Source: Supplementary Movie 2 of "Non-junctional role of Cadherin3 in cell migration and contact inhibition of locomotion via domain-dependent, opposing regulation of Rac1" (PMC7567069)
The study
The authors take mesendoderm from gastrula-stage (stage 11.5) Xenopus laevis embryos and test how the adhesion molecule Cadherin3, and the small GTPase Rac1, affect the movement of cells in sheets and as single cells, including what cells do when they meet.

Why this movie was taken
It is the wild-type reference for the single-cell collision assay. Mesendoderm was dissociated into single cells, plated on fibronectin-coated glass in low calcium and magnesium medium (so that cells can migrate and collide but do not aggregate), and filmed on an inverted microscope. No mutant construct or drug. The supplement says brightfield illumination; in the frames cells look bright on a dark background. No fluorescent marker is stated for this movie. Single panel. The printed clock runs from 0 to 25 min over 101 frames, which fits the 15 s interval in the methods; the movie legend says 30 s, so the interval is unsure. Scale bar 20 µm.

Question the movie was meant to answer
How do the direction and speed of a migrating wild-type cell compare before and after it touches another cell?

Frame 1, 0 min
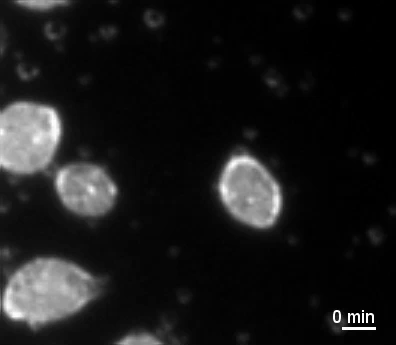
These are mesendoderm cells, the large, yolk-laden cells that in the intact gastrula crawl as a cohesive sheet over the fibronectin-lined blastocoel roof (PMC11360141). From other work, integrin α5β1 grips the fibronectin, Rac1 drives actin assembly in lamellipodia at the front, and actomyosin pulls the rear forward. Cadherin3 joins neighbours through calcium-dependent binding, and tension on those junctions helps orient protrusions away from the contact. Here the sheet has been taken apart, and low calcium should weaken cadherin bonds enough for contacts to be brief. The experiment can therefore ask whether touch alone makes a wild-type cell stop, turn or change speed.

At the start, most cells are separate, compact and about 40–60 µm long, with bodies probably bright because yolk platelets scatter light. The lower-left cell is the most clearly polarized: its body tapers into a thin, faint fan, probably a yolk-poor lamellipodium facing open substrate. The small cell above it lies very close to a larger neighbour. Faint material fills the gap, but similar specks are scattered over the glass, so whether these two touch cannot be told. The oval cell in the centre-right stands alone, with no broad protrusion evident. One frame cannot give direction or speed, so polarity is only a hint of where cells will go.

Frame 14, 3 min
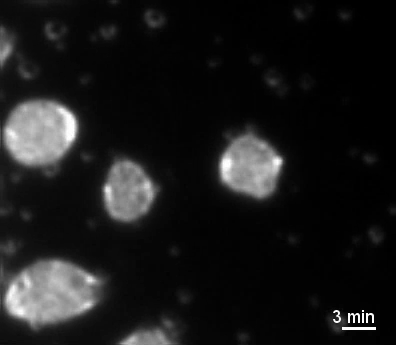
The small cell crawls away from its larger neighbour toward the lone centre-right cell, covering about 25 µm in 3 min. It moves slowly at first, then roughly twice as fast once its rear pulls in at about 2 min and the cell shortens. The speck between it and its neighbour stays put throughout, so no cell contact is seen to break and release from touch cannot be credited with the acceleration. The larger neighbour advances more slowly the same way, so they are not simply repelling each other.

The lone cell advances in steps: it stays elongated for about 2 min, then its rear shortens by roughly 15 µm within about 45 s, leaving a compact body with small protrusions at the opposite end. Probably rear adhesions to fibronectin gave way under actomyosin tension.

The fan-bearing cell hardly moves although its fan persists, so a visible protrusion is not enough for net movement. No new collision has occurred; this is pre-contact behaviour.

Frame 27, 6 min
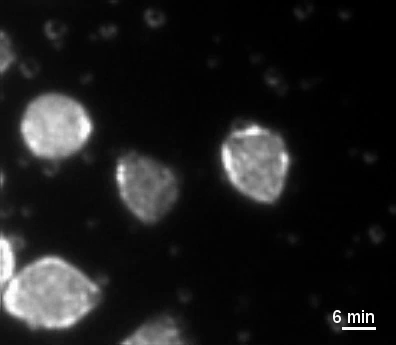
The small cell keeps crawling toward the lone cell but slows, its body advancing about 10 µm in 3 min versus 25 µm before, so its earlier acceleration was not sustained. Its front advances about half again as far as its rear, so it widens. It also dims while its trailing edge stays bright, probably because a spreading, thinner body puts less yolk in the light path. The gap ahead narrows from about 35 to 25 µm.

The lone cell rounds up, then re-elongates with almost no net travel, extending a faint lobe at one end and tapering at the other. It is probably building a new polarity axis after its rear release. The large round cell advances about 10 µm with no obvious lamellipodium.

A newcomer reaches the back of the fan-bearing cell by about 6 min, apparently the first new contact. The fan fades around then. Touch-induced collapse is possible, but rear contact might be expected to favour forward protrusion, so the timing may be coincidental.

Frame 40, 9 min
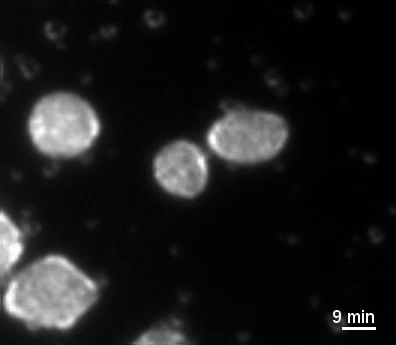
The small cell completes a step of its crawl and ends up almost against the lone cell. Its front creeps forward steadily, about 17 µm over the interval, while its rear stays anchored for more than 2 min. The rear then lets go, moving roughly 14 µm in about the last 30 s. Probably tension built up until actomyosin pulled the fibronectin adhesions free. The released body is rounder and brighter, supporting the idea that it dimmed earlier because it was stretched thin.

The lone cell first draws in its tapered end, showing that this was its rear, then elongates on a new axis and extends about 8 µm toward the approaching cell. Both cells therefore close the gap, now a few micrometres at most. Actual touching is unresolved, so the rear release cannot yet be called a collision response; similar releases occur in isolated cells here.

The fan-bearing cell barely moves after its neighbour's arrival, so that apparent contact triggers no prompt escape.

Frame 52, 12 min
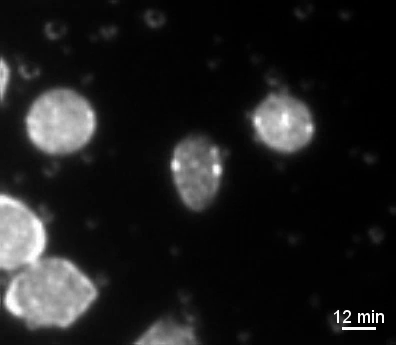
The lone cell and the small cell now apparently collide, stay joined for a little under 3 min, and then part. During contact the lone cell's touching end narrows to a point against the small cell while its far end creeps about 6 µm away. The touching end, recently extended toward its neighbour, has thus become the rear. It then snaps back by roughly 21 µm within about 15 s, leaving a rounded body and a gap of about 20 µm. This fits contact inhibition of locomotion, probably through Rac1 activity shifting to the free side. In colliding neural crest cells, substrate adhesions near the contact are lost and tension builds across it until the pair separates (PMC5988567); the narrowing and snap would fit that. Similar rear release occurred before contact, however, so the reversal of the lone cell's brief extension is better evidence than the snap itself.

The small cell creeps on for about 1 min, then stalls and elongates across its former path, with a faint, probably thin upper end. It does not visibly recoil at separation, suggesting firm fibronectin anchorage.

The newcomer advances about 14 µm along the flank of the fan-bearing cell, which stays put. A dark seam separates much of their flanks until the two press together at the end of the interval, so touching need not part a pair quickly.

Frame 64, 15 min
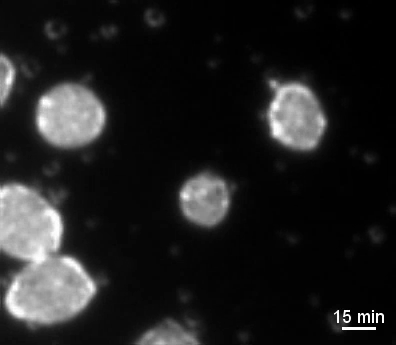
The small cell now moves off on a new heading, so both collision partners have turned away from each other. After the cells parted, its lower front crept forward about 7 µm while its upper end stayed anchored for over 2 min. The upper end then let go and jumped roughly 22 µm within about 30 s, carrying the body away across its approach path. The thin upper end I noted earlier was therefore the rear. As before, the cell dims while stretched and brightens on rounding up, as expected if its yolk-filled body flattens and then thickens.

The lone cell drifts about 9 µm farther away, and the gap nearly doubles to about 40 µm. Both responses fit contact inhibition of locomotion, probably a redirected Rac1-driven front. The small cell's stepwise crawl is unchanged, so contact seems to alter direction more than mechanism, though this is one collision.

The newcomer advances about 10 µm while still apparently touching the fan-bearing cell, which again stays put.

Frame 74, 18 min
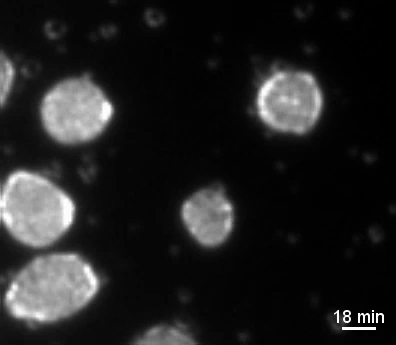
The long contact between the newcomer and the fan-bearing cell ends. The newcomer keeps crawling, about 10 µm along and away from its partner; their attachment shrinks to a narrow point and parts at about 17.5 min, leaving a gap of roughly 4 µm. The fan-bearing cell stays put, so this pair separates because one cell crawls off, with little recoil. They were together for about 11 min, though pressed tightly only for the last 5 or so, against just under 3 min in the other pair, so contact slows dispersal here without preventing it. Weak cadherin bonds in low calcium probably let the cells peel apart.

The small cell and the lone cell move about 10 µm each and widen their gap to around 45 µm, but only the small cell holds its post-collision heading. The lone cell, which had been moving directly away from its partner, swings by roughly 80° and resumes the course it followed before the collision. The persistence in the small cell suggests a lasting change in polarity, probably maintained by front Rac1 activity; the lone cell's escape heading was short-lived. The lone cell advances its far side, while its rear holds, then draws in over about 1.5 min, slower than its earlier snaps.

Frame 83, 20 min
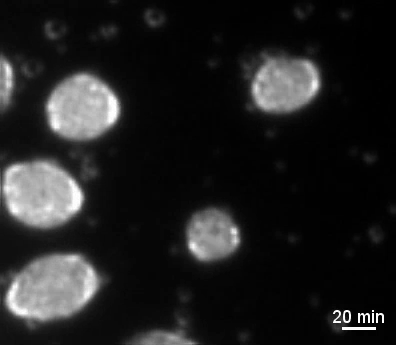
Both collision partners keep crawling apart. The small cell's new polarity has now lasted through several cycles of extension and retraction, whereas the lone cell is following its old, pre-collision course, which happens to lead away. The small cell and the lone cell travel about 11 and 10 µm in roughly 2 min, a little faster than last interval and within their pre-contact ranges, and their gap widens to a little over 60 µm. The lone cell draws in its rear by about 12 µm, mostly in the first minute, behind small protrusions at its front. The small cell loses its faint trailing tuft and rounds up without a snap, so its rear adhesions probably yield gradually this time.

The newcomer crawls about 10 µm directly away from the stationary fan-bearing cell, opening their gap to about 14 µm. Its path now leads toward the large round cell, roughly 12 µm ahead, so moving away from one contact may bring another collision. The large cell drifts only about 4 µm, and no turn is visible before touch, as expected if redirection requires contact.

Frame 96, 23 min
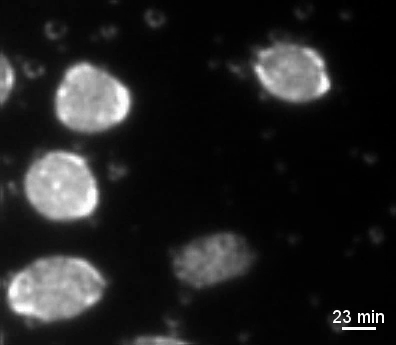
The former collision partners keep separating about 10 min after they parted, the small cell still on the heading it took after contact and the lone cell still roughly on its earlier course. The small cell travels about 15 µm and the lone cell about 8 µm, widening their gap to roughly 83 µm. Only the lone cell slows noticeably.

The small cell also stretches sideways to its path, from roughly 30 to 45 µm, and dims by about a quarter. It is probably flattening as both ends spread on fibronectin; the other cells keep their brightness, so a general loss of focus or light does not explain the dimming. Its long axis therefore does not predict its heading. The lone cell pulls in its rear corner and leaves a faint tuft behind on the substrate, perhaps detached material.

The newcomer shows the familiar release: its rear corner holds for over a minute, then jumps about 7 µm within 45 s. The collision that seemed likely has not happened, because the newcomer travels mostly alongside the large cell, which drifts about 7 µm at its usual pace and keeps the gap near 11 µm. The large cell therefore shows no response before touch. The fan-bearing cell extends its front by only about 2 µm and otherwise stays anchored.

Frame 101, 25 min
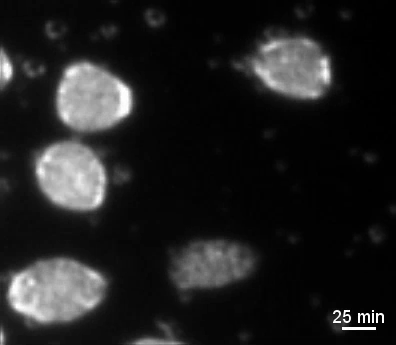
The newcomer, having left the fan-bearing cell, is now crawling into a probable new encounter. It advances about 8 µm, mostly in the last 45 s, front and rear together, so this step involves little stretching. Its gap to the large round cell shrinks from about 11 to 4 µm. A faint speck that already lay in the gap is caught between them, so the material spanning it need not be a protrusion and contact is unproven. The large cell barely moves or turns. The movie ends before any outcome.

The former collision partners move about 3 µm each and keep separating. For the small cell this is about half its recent pace, so its direction outlasts its speed; for the lone cell the pace is unchanged, because this interval lasts only about 75 s. The small cell draws in its rear by about 4 µm while its front barely moves, staying dim and broad. The lone cell's front advances slightly, and its rear corner now meets the tuft behind it through a faint process, which may be a retraction fibre or a small new protrusion.

Overall, one brief collision turned the small cell onto a lasting new course and reversed the lone cell's short extension toward it, with no lasting speed change clearly attributable to touch.

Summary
Dissociated wild-type mesendoderm cells crawl by extending and spreading their fronts while adhesions, probably integrin on fibronectin, hold the rear until it yields or is released suddenly. From other work, Rac1 drives the front, actomyosin pulls the rear, and cadherin joins touching cells; none of these is visible here. Low calcium probably keeps contacts weak.

From 0 to 9 min the small cell crawled toward the lone cell, which moved roughly at right angles to that path and then extended toward it. They apparently touched from about 9.5 to 12.5 min, and parted when the lone cell's touching end snapped back. The small cell released from its old path by 15 min, and their gap grew until 25 min. Meanwhile a newcomer stayed with the stationary fan-bearing cell from about 6 to 17.5 min, pressed tightly only from about 12.5 min, crawled off, and was nearing the large cell at the end. Contact thus reoriented the small cell without visibly changing how it crawls.

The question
Partly. The small cell turned about 90° and kept the new course to the end. It averaged roughly 6 µm/min before contact and 4.5 µm/min after, though its speed varied as much without contact. The lone cell averaged about 3.5 µm/min before and 3 after. It moved away from its partner for about 3 min, then resumed its pre-contact heading, so contact reversed only its brief extension toward its partner. The newcomer kept crawling at about 4 µm/min after separating, but its pre-contact path is out of view; the fan-bearing cell stayed put. One complete collision supports contact inhibition of direction but cannot establish a speed effect.

The Rac1 shift proposed for this collision is supported by another collision: in the paper's wild-type Rac1 movie, high activity moves during contact from the touching side round to the free side, where the new front forms. In neural crest, cadherin contacts lower Rac1 at the contact and raise it at the free edge (PMC2913244).

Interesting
1. Rears hold for minutes, then can jump 14–21 µm within about 30 s, with or without contact. Adhesions may fail collectively under tension. The jumps are clear; the cause is a guess. Test with labelled integrin and myosin, traction microscopy, and mild myosin inhibition.

2. One contact lasted just under 3 min, the other about 11, of which about 5 were tight; the wild-type pair in the Rac1 movie stayed together about 8 min, and one pair with mutant Cadherin3 (ΔE) more than 20. Separation may require both partners to pull, or depend on contact geometry, since the second was sliding contact with a stationary cell. The differences are clear, but so few pairs prove nothing. Test by scoring contact angle and partner motility across many collisions, with labelled Cadherin3.

3. The small cell broadened across its path and dimmed while still advancing (20–25 min). It may flatten into a wide-fronted crawl, so body axis need not mark polarity. Confidence is moderate: other cells did not dim, which argues against a general focus change, but height was not measured. Test with membrane-labelled confocal stacks and a Rac1 activity sensor.

